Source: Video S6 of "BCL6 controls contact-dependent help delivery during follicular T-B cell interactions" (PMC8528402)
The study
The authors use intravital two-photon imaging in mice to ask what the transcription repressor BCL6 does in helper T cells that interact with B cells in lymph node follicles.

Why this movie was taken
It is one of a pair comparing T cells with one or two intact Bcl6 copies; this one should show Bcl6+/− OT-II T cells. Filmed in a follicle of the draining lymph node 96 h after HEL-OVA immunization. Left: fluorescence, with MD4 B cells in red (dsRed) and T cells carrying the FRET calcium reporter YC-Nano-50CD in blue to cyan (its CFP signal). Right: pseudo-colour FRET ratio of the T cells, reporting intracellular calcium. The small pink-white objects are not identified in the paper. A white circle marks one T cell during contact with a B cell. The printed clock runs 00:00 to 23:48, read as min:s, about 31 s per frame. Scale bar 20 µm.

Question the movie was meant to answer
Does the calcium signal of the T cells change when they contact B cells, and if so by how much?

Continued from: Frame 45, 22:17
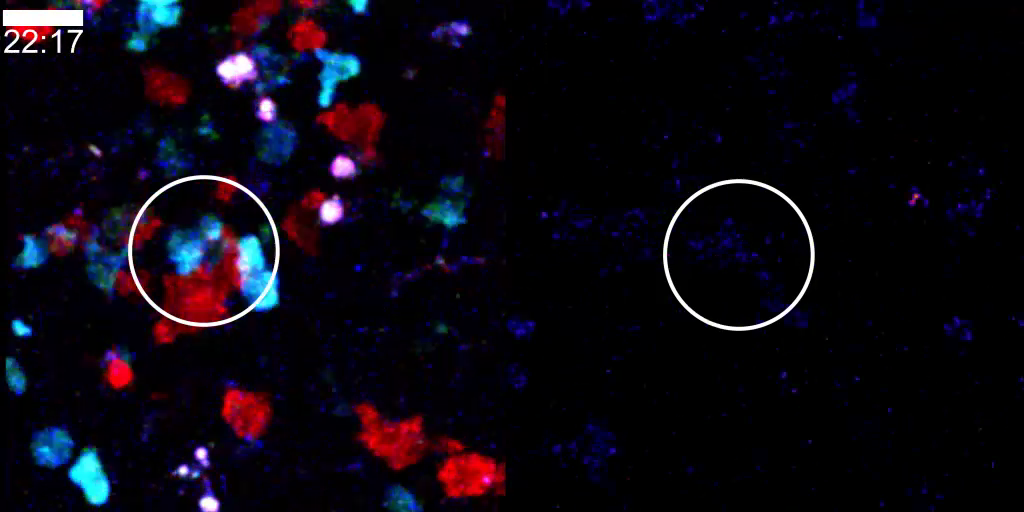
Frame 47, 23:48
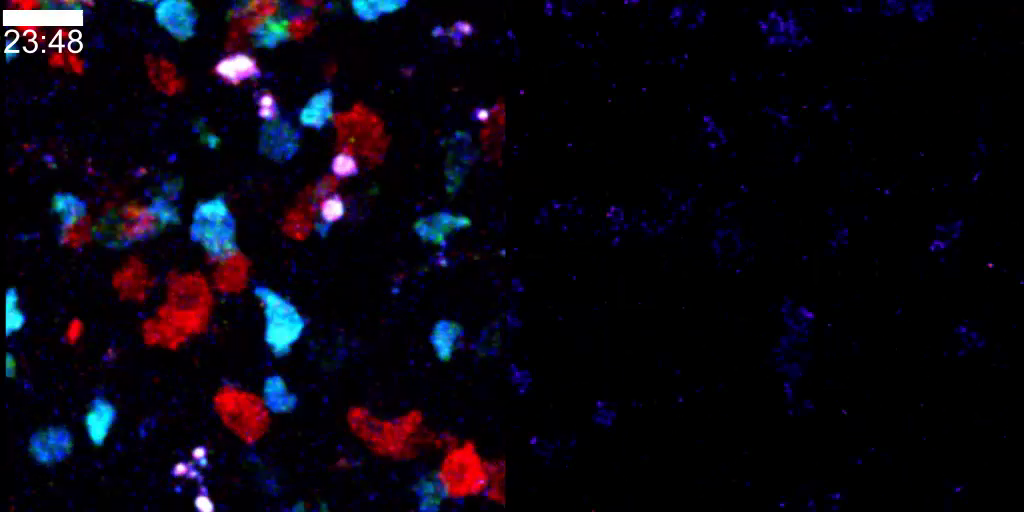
The circled T cell lets go of its B cells after about 10 min of apparent contact, without a sustained calcium response. At 22:47 its broad, probably leading front points away while a narrow rear still reaches the upper B cell. By 23:48 the whole body is clear, its tapered end pointing back, as expected if a uropod releases last. After release its ratio is speckled at about the level it had through most of the contact, and less than half that of the 20:15 rise. The free cell therefore does not reproduce that rise, which leaves a brief TCR-driven pulse during contact as a reasonable reading, though spontaneous fluctuation remains possible.

The two B cells that had merged into one outline separate, and the second T cell elongates with its tip on the smaller one. Another T cell appears beside the B cell below. Both ratios stay faint.

Throughout, these T cells adhere, probe and exchange partners with calcium mostly near rest. A few contacts carried small rises: brief ones in the long-bound and circled T cells, and a longer low-level one in the cupped T cell. Whether the probable loss of one Bcl6 copy limits their size requires the paired Bcl6+/+ movie and quantified ratios.

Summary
In this follicle, OT-II helper T cells crawl among MD4 B cells that can display OVA peptide. Receptor recognition would be expected to raise T cell calcium and the cameleon's FRET ratio. From 00:00 to 05:34, the T cells search and make brief encounters with ratios near rest. One T cell then holds a B cell from about 06:35, reshapes against it and detaches by 13:10, with small calcium rises at 06:35 and 09:37. A serially sampling T cell tests two B cells without a response, then stays on a third from 11:39 and carries a low, raised ratio from 12:39 until it leaves view after 17:13.

The later circled T cell touches the central B cells by 12:39. It wedges between two of them by 16:12, spreads arms over them at 17:43, slides along their flanks from about 19:14, and is clear by 23:48. Its ratio rises only briefly, at 16:12 and 20:15. B cells also creep, cluster and separate, so both partners shape these encounters. Adhesion and actin-driven motility therefore proceed mostly with calcium near rest.

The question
Some B cell contacts come with a calcium rise, but all rises stay at the low end of the displayed scale. The ratio panel runs about 30 s ahead of the fluorescence until the end, so these times follow the fluorescence clock. The long-bound T cell peaks at 06:35 and, at about three times its preceding display level, at 09:37, then falls to its lowest as it detaches. The serial sampler roughly doubles its level on its third B cell and keeps it for at least 4.5 min. The circled T cell about doubles at 16:12 and nearly triples at 20:15, each time for about one frame; after release at 23:48 it is near its usual contact level. The YFP-to-CFP balance rises at the same moments. Other contacts show no change, and the upper T cell sits steadily at a comparable level without a lasting B cell partner, so level alone does not prove antigen signalling.

The movie answers partly: it shows small, mostly brief rises, but display levels are not ratios and give no true fold change. In the companion movie (probably Video S5, Bcl6+/+), the circled T cell reaches the upper part of the scale at about 07:34 and stays intermittently raised for roughly 9 min. That fits weaker signalling here, but cells with a similar YFP-to-CFP balance appear at different points on the two scales, so they may not be displayed alike. A Bcl6 effect needs original ratios, many contacts and confirmed genotype.

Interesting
1. Adhesion outlasts signalling. Contacts of about 6 and 10 min persist between brief calcium pulses, perhaps held by integrins or SLAM-family receptors; other work finds SLAM and SAP proteins crucial for stable B-T conjugates [PMC5770159]. I am fairly confident of the pattern, less so of membrane contact. Blocking LFA-1 or SAP, and comparing B cells lacking MHC II, would test whether adhesion needs antigen; adding OVA peptide would check that the reporter can respond.

2. Contacts differ in signal pattern. The cupped T cell holds one flank with a lasting low signal, while the circled cell slides along B cells with isolated pulses, resembling a mobile contact (kinapse) more than a stable synapse. Antigen amount or ICOS costimulation, reported to boost calcium in follicular helper T cells [PMC6104813], might explain the difference. Confidence is moderate; three-dimensional imaging with actin and TCR reporters would test it.

3. The upper T cell moves little through at least 13:10 yet shows a steadier, fuller ratio trace than most contacting cells. It may hold an unlabelled partner, have slightly raised resting calcium, or simply express more reporter, as its bright CFP suggests. Confidence is low. Labelling endogenous B cells, dendritic cells and stroma, and calibrating ratio against expression, would separate these.

